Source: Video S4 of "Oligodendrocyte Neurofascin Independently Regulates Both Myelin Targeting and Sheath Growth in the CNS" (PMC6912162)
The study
The authors use zebrafish larvae and mice to test what the cell adhesion molecule Neurofascin, made by oligodendrocytes, does during myelination in the central nervous system.

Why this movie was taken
It is part of a time-lapse comparison of oligodendrocytes in control-injected animals and animals injected with a morpholino that blocks production of Neurofascin B (nfascb MO). This one should be an nfascb MO animal, Tg(sox10:KalTA4, UAS:mEGFP), imaged live in the spinal cord from about 2.5 days post-fertilization. The single grey channel is membrane-tethered GFP, which outlines the oligodendrocyte and its processes; axons and neuronal cell bodies are not labelled. Single panel, confocal z-stack projection, lateral view, anterior left, dorsal up. One frame every 10 min; the clock (h:min) runs from 00:00 to 11:00. No scale bar in the frames.

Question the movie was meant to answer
How do the processes of a Neurofascin B-depleted oligodendrocyte behave over time, and what shapes do they take?

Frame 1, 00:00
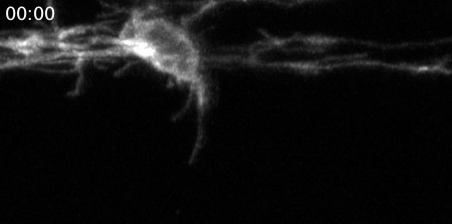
An oligodendrocyte in the larval spinal cord is already extending processes along the body axis, the stage at which it chooses what to myelinate. Membrane-tethered GFP outlines its rounded soma, with a dimmer interior where the nucleus probably sits, and several long, roughly parallel processes running anteriorly and posteriorly. Their alignment suggests they follow axon tracts, though axons are unlabelled and some membrane could belong to neighbouring cells.

In zebrafish, oligodendrocytes normally send out many exploratory processes, retract most of them, and over a few hours convert those that make stable axonal contacts into sheaths, which wrap and lengthen along the axon. Adhesion molecules help decide which contacts persist. Neurofascin B is one candidate, and this animal should lack most of it, so the movie asks whether processes still explore, withdraw and form sheaths on appropriate targets.

At this moment the cell can clearly polarise and branch despite the expected depletion. Besides its longitudinal processes, it sends a long, tapering process ventrally from the soma, with a shorter branch near its base, and a smaller process with a bent tip descends from the anterior bundle. These are thin, like exploratory processes, and none yet has an obvious sheath or rounded wrap. A single frame cannot show whether they are growing, stable or retracting.

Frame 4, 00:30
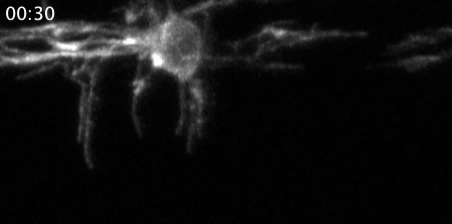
The oligodendrocyte is exploring vigorously: single processes extend or withdraw by one to two soma lengths within 10 min, so motility clearly survives the expected Neurofascin B depletion. The long ventral process from the soma collapsed to short stubs by 00:10, then the cell sent several slender processes back into the same region. Anteriorly, the bent process first ran along the body axis at 00:10, but that course was lost, and by 00:20 two closely parallel processes reached ventrally instead. They persist now with separate tips, so they are probably two processes sharing a path rather than the edges of one sheath. Another process has grown down from near the soma.

Such reversals probably reflect actin-driven protrusion and contacts that fail to stabilise, though normal oligodendrocytes also explore this way. Posteriorly, longitudinal processes have shortened, opening a gap before membrane that probably belongs to a neighbouring cell. Meanwhile the soma has rounded up. No definite sheath has formed yet.

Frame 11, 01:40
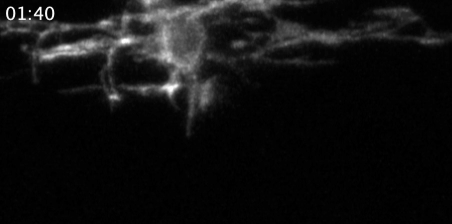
The oligodendrocyte is still sampling targets rather than settling, but it has now sent a process along a new path that may follow an axon. A short anteriorly bent process beneath the soma, first visible at 01:10, lengthens abruptly between 01:30 and 01:40 into a thin, straight process parallel to the body axis. It probably found an axon to track, though an earlier longitudinal process was lost, so this is not yet a sheath.

Most anterior ventral processes remain transient. The anterior pair merges into one shaft with a forked, then hooked tip, reaches farther ventrally by 00:50, and is gone by 01:20, replaced by shorter processes. This weakens my earlier reading of two separate processes; one flattened or looped process is also possible. Another anterior process briefly curls into a ring at 01:30, perhaps around a small target, but the ring is gone by 01:40.

The soma's own ventral process behaves differently: it stays in every frame, shortening until 01:20, then regrowing by most of a soma diameter within 10 min as a thicker rod. The cell can therefore hold one path while varying its reach. Beside this rod, a small rounded patch of membrane appears at 01:40, a new shape that no thin process has yet taken.

Posteriorly, membrane now spans the former gap, either from this cell or a neighbour. Turnover alone does not distinguish depletion from normal exploration.

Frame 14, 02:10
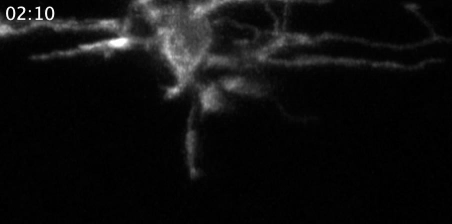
The oligodendrocyte is withdrawing from its anterior targets while extending elsewhere, so retraction is local rather than a whole-cell collapse. The straight process that I suggested might be tracking an axon has already shortened and thinned by 01:50, when its tip just meets the descending anterior branch, and only a stub beneath the soma remains from 02:00. Any axonal contact there was brief and did not mature into a sheath; contact with the cell's own branch might also have prompted retraction, though the two may only overlap in projection. The descending branch, double-contoured at 01:40, narrows to a single strand and then a stub. A bright swelling at its base enlarges, perhaps as retracted membrane accumulates.

By contrast, a posterior process lengthens in every frame along the body axis. This steady, directed growth makes it a better candidate for following an axon, though it is still thin. The soma's ventral process extends until 01:50, then stalls and develops a thicker middle segment. The rounded patch beside it becomes two lobes, and a slender, curling process reaches posteriorly from the second. The cell can therefore sustain some outgrowth despite the expected Neurofascin B depletion; whether those contacts last remains open.

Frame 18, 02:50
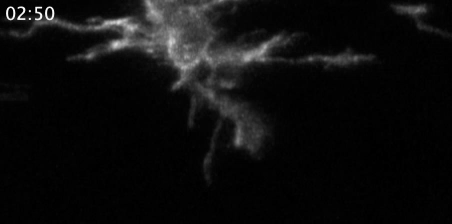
The oligodendrocyte is changing the form of its protrusions as well as their length, building a broad, sheet-like process while its longest longitudinal contacts give way. Between 02:10 and 02:20 the rounded lobe beneath the soma sends a club-shaped process ventrally and posteriorly; it narrows, then spreads into a fan by 02:50, probably a flattened lamella pushed out by branched actin. A thin process grows from this fan in the last interval, while the older ventral process, withdrawing since 02:30, falls to about half its length.

The posterior process I favoured as following an axon thickens into a bright spindle by 02:30. This could be an attempt to wrap, or local membrane accumulation. By 02:50 the spindle is dimmer and ragged and the tip has pulled back, so that contact now looks less stable than I suggested. The posterior process above it parts from the distal membrane by 02:30 and withdraws, supporting the idea that the distal piece is a neighbour's. No definite sheath has formed.

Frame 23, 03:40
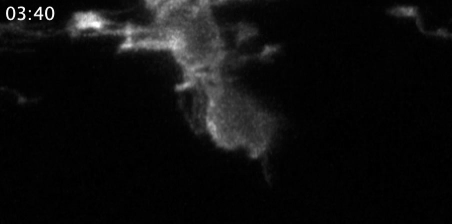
The oligodendrocyte is concentrating membrane into a few broad structures while its thin processes keep turning over. The fan beneath the soma swells into a rounded lobe by 03:10, then enlarges to roughly soma size. It remains joined to the soma by a neck, with a brighter anterior and ventral rim by 03:40. Its persistence makes a purely exploratory lamella less likely than I suggested; the sheet may be spreading over a rounded target such as a neuronal cell body. Neurons are unlabelled, and a flat lamella could look similar in projection.

Anteriorly, a longitudinal process thickens at 03:10, then condenses into a short, very bright swelling by 03:20 that persists. This could be local wrapping or membrane gathered during retraction, but is not yet a lengthening sheath. Posteriorly, the long axon-tracking candidate draws back in every interval and is lost by 03:40; this steady withdrawal confirms that the contact failed. Slender anterior processes beneath the soma peak at 03:30 and vanish within one interval, so rapid exploration continues.

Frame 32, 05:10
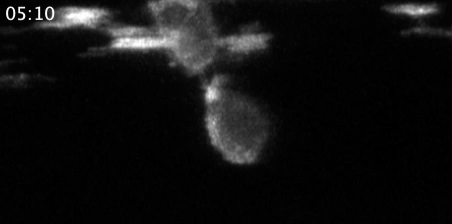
The oligodendrocyte is shifting from exploration to consolidation, keeping two kinds of contact: short segments along the body axis and a rounded wrap beneath the soma. The lobe loses its ragged outline by 04:00 and becomes a smooth oval with a bright rim and dimmer interior from 04:40. Its neck thins and membrane concentrates where it joins the lobe. Such a shell strengthens the idea that the sheet encloses a neuronal cell body, an inappropriate target for myelin, though the neuron is unlabelled and one movie cannot tie this to Neurofascin B loss.

Beside the soma, the anterior process thickens into a bright, straight bar, while ragged posterior loops condense into a similar bar between 04:20 and 05:10. The farther anterior swelling fluctuates but ends longer along the axis, so early sheath formation now looks likelier than membrane gathered by retraction. Meanwhile most slender processes disappear: a club-tipped ventral one at 04:00 is gone by 04:20, and one from the lobe at 05:00 is gone at 05:10.

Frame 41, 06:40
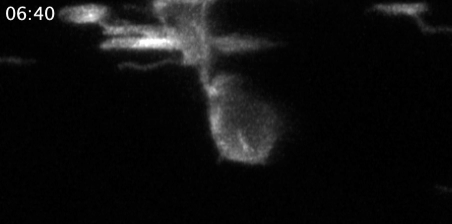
The oligodendrocyte is holding on to its rounded wrap and short axial segments, so these contacts are much more stable than its exploratory processes. The lobe keeps its bright-rimmed shape for the whole 90 minutes, linked to the soma by a narrow neck that is a distinct stalk by 06:40. This persistence favours wrapping of a cell body over a passing lamella, though the presumed neuron remains unlabelled. Its membrane is still being remodelled: linear ridges cross it at 05:40 and again near its ventral end at 06:40, probably folds or overlapping membrane edges, and from about 06:00 a second, smaller rounded cap forms where the stalk joins it. The cap could be gathered membrane or a second small target.

The soma itself shifts dorsally while the lobe and axial segments hold their level, so its dim nuclear region leaves the imaged area and mainly its tapering ventral end stays in view. The contacts therefore seem anchored to the tissue rather than carried by the cell body.

Anteriorly, two parallel bars beside the soma lose their wispy extensions and become better defined, consistent with young sheaths. The posterior bar dims and tapers to a fine tip. The farther anterior segment contracts into a smooth oval by 06:00, which weakens my reading of it as a lengthening sheath; it might enclose a small rounded target. Exploration has not ended: a thin, wavy process, absent at 06:20, runs anteriorly from the soma's base from 06:30.

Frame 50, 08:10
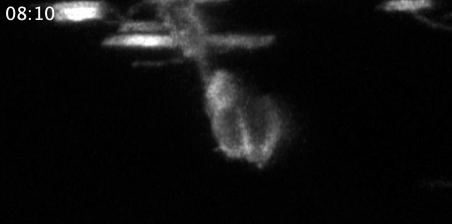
The oligodendrocyte is reorganising its rounded wrap while its axial segments mature, so a lasting contact need not be a fixed one. The lobe stays a bright-rimmed cup for most of the interval, while the cap near the stalk, already present, becomes more compact and brighter between 07:30 and 08:00. From 07:30 a spot on the ventral rim grows inward as a short spike; a faint line crosses the lobe at 07:50, and by 08:10 a sharp ridge spans most of it, with a notch beside the cap. This could be a fold, two sheet edges meeting, or membrane pressed between neighbouring cell bodies, so whether the sheet covers one target or more is open.

The bars beside the soma look more like young sheaths: the posterior one trades its tapered tip for a blunt end and lengthens slightly after 07:10, while the lower anterior one sharpens. The farther anterior oval brightens and becomes more bar-like, again favouring an axial wrap. A slender process beside the lobe at 07:10 is gone by 07:40, but the wavy one from the soma's base persists, though shorter.

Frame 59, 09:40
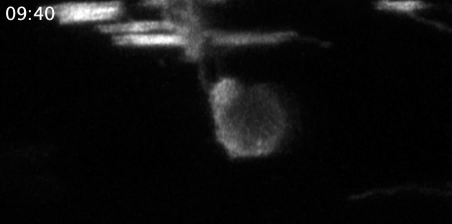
The oligodendrocyte is adjusting its young sheaths individually while keeping its rounded wrap, so it maintains both kinds of contact. The ridge across the lobe is gone by 08:20, leaving a bright patch on the ventral rim, and the lobe is again a single bright-rimmed cup, with only a brief inward spike at 08:50. Such rapid loss favours a transient fold or meeting sheet edges over a boundary between two enclosed cells. The cap near the stalk persists but shrinks to a small knob by 09:40, perhaps gathered membrane or a second small target. The stalk narrows to a faint thread as the soma's ventral end continues to withdraw dorsally, yet the wrap does not collapse.

The posterior bar lengthens gradually, then sends a fine process beyond its tip by 09:40, probably exploring farther along the same axon. The upper anterior bar gains about half a soma width and the farther anterior segment also lengthens, strengthening the sheath reading. The lower anterior bar instead draws its tip back slightly, so each sheath seems to be regulated on its own rather than by one cell-wide growth signal. Other exploration is brief: the wavy process is gone by 08:40, and a ventral spike on the lobe then is only a nub by 09:00.

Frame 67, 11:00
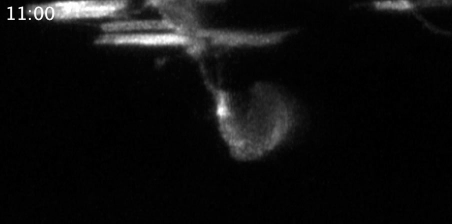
The oligodendrocyte keeps its rounded wrap to the end of the movie, but is remodelling the wrap's dorsal side. The knob near the stalk brightens abruptly by 10:20, then narrows into a streak by 11:00. As it shrinks, the notch beside it widens, leaving an open, bright-rimmed cup whose projected area falls by about 15% after 10:10. The sheet edge is probably withdrawing and its membrane gathering there, which makes my idea of a second small target less likely. The presumed neuronal cell body may therefore be only partly covered; whether the wrap is starting to fail is unclear. Besides the thin stalk, a fainter second strand runs toward the knob, and a small loop forms and disappears beside the stalk at 10:00, so this connection is still being remodelled.

The lower anterior bar regains the length it had lost and briefly puts out a fine tip process at 10:50, supporting a live axonal sheath with a mobile end. The posterior bar's fine process is gone by 09:50, reappears hooked at 10:00 and is lost again by 10:10, without lasting gain. Thus this cell, expected to lack most Neurofascin B, forms axial sheaths yet also holds a cell-body-like wrap for hours. Linking that to the depletion needs a control comparison, because wild-type zebrafish larvae also carry some wrapped cell bodies at 3 days and lose most of them a day later (PMC6805957).

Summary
Oligodendrocytes send out many processes, withdraw most of them, and build myelin on the contacts that stabilise. From 00:00 to about 03:30 this cell explored: ventral processes collapsed and regrew within single 10-min intervals, and long axial processes, including a posterior axon-tracking candidate that drew back from 02:50 and was lost by 03:40, failed to last. A small rounded patch beneath the soma appeared at 01:40, fanned out by 02:50 and reached roughly soma size by 03:40. It became a smooth, bright-rimmed oval by 04:40, probably a sheet enclosing a neuronal cell body. Between about 04:00 and 05:10 slender processes became scarce and axial membrane condensed into bars, likely young sheaths. These later behaved individually: posterior and upper anterior bars lengthened modestly, while the lower anterior one shortened after 08:00 and regained its length by 11:00. The wrap persisted while its membrane was remodelled: a cap formed near the stalk from 06:00, a ridge crossed the lobe at 08:10 and was gone by 08:20, the stalk thinned to a thread as the soma shifted dorsally, and the wrap was an open cup by 11:00. The cell therefore moved from exploration to consolidation, keeping two kinds of contact.

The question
This movie answers the question partly. It describes process behaviour clearly: early processes are thin, motile and mostly transient (00:00 to 02:10), and later ones take two lasting shapes, straight axial bars resembling sheaths and one rounded, cell-sized wrap (03:40, 08:10, 11:00). The wrap lasts more than six hours, so it is not a passing lamella. That the rounded target is a neuronal cell body is an inference, because neurons are unlabelled. In other work, nfascb mutant zebrafish wrap neuronal cell bodies and the number rises with age, but most wild-type larvae also have some at 3 days and have lost most by 4 days (PMC6805957). One wrap at this age therefore fits depletion without proving it. In companion movies from the study, whose treatment labels are not in the files, one cell forms a similar stalked, round shell and another forms many axial sheaths with no obvious shell of its own; both explore first. The cause of the wrap, and any change in process turnover, need labelled controls, more cells, and confirmation of this animal's treatment and knockdown.

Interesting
1. Slender processes become scarce as the wrap and bars consolidate (04:00 to 05:10), though occasional ones return, such as the wavy process at 06:30. Stable contacts may draw on membrane or actin, or signal the cell to stop exploring; a developmental timer is equally possible, since zebrafish oligodendrocytes normally start all their sheaths within about five hours (PMC5912901). Confidence in the timing is moderate, in the cause low. Laser-ablating a young sheath or the wrap would test whether exploration resumes.

2. The wrap persists although its stalk becomes a thread (09:40 to 11:00). The soma shifts dorsally while the lobe stays at its level, so the stalk may be stretched, and adhesion to the target may hold the wrap with little supply from the soma. The thinning and shift are clear, the explanation a guess. Photobleaching the wrap's GFP would measure membrane exchange, and cutting the stalk would test dependence on the soma.

3. The wrap opens dorsally late as membrane brightens near the stalk (10:20 to 11:00). This could be partial withdrawal, or correction of a misplaced wrap: wild-type larvae retract most such wraps over the following days, and kif1bp mutants, with too few axons for their oligodendrocytes, retract only 27% (PMC5912901). Confidence is low; projection could hide membrane. Longer imaging with labelled neurons and an actin reporter would help.

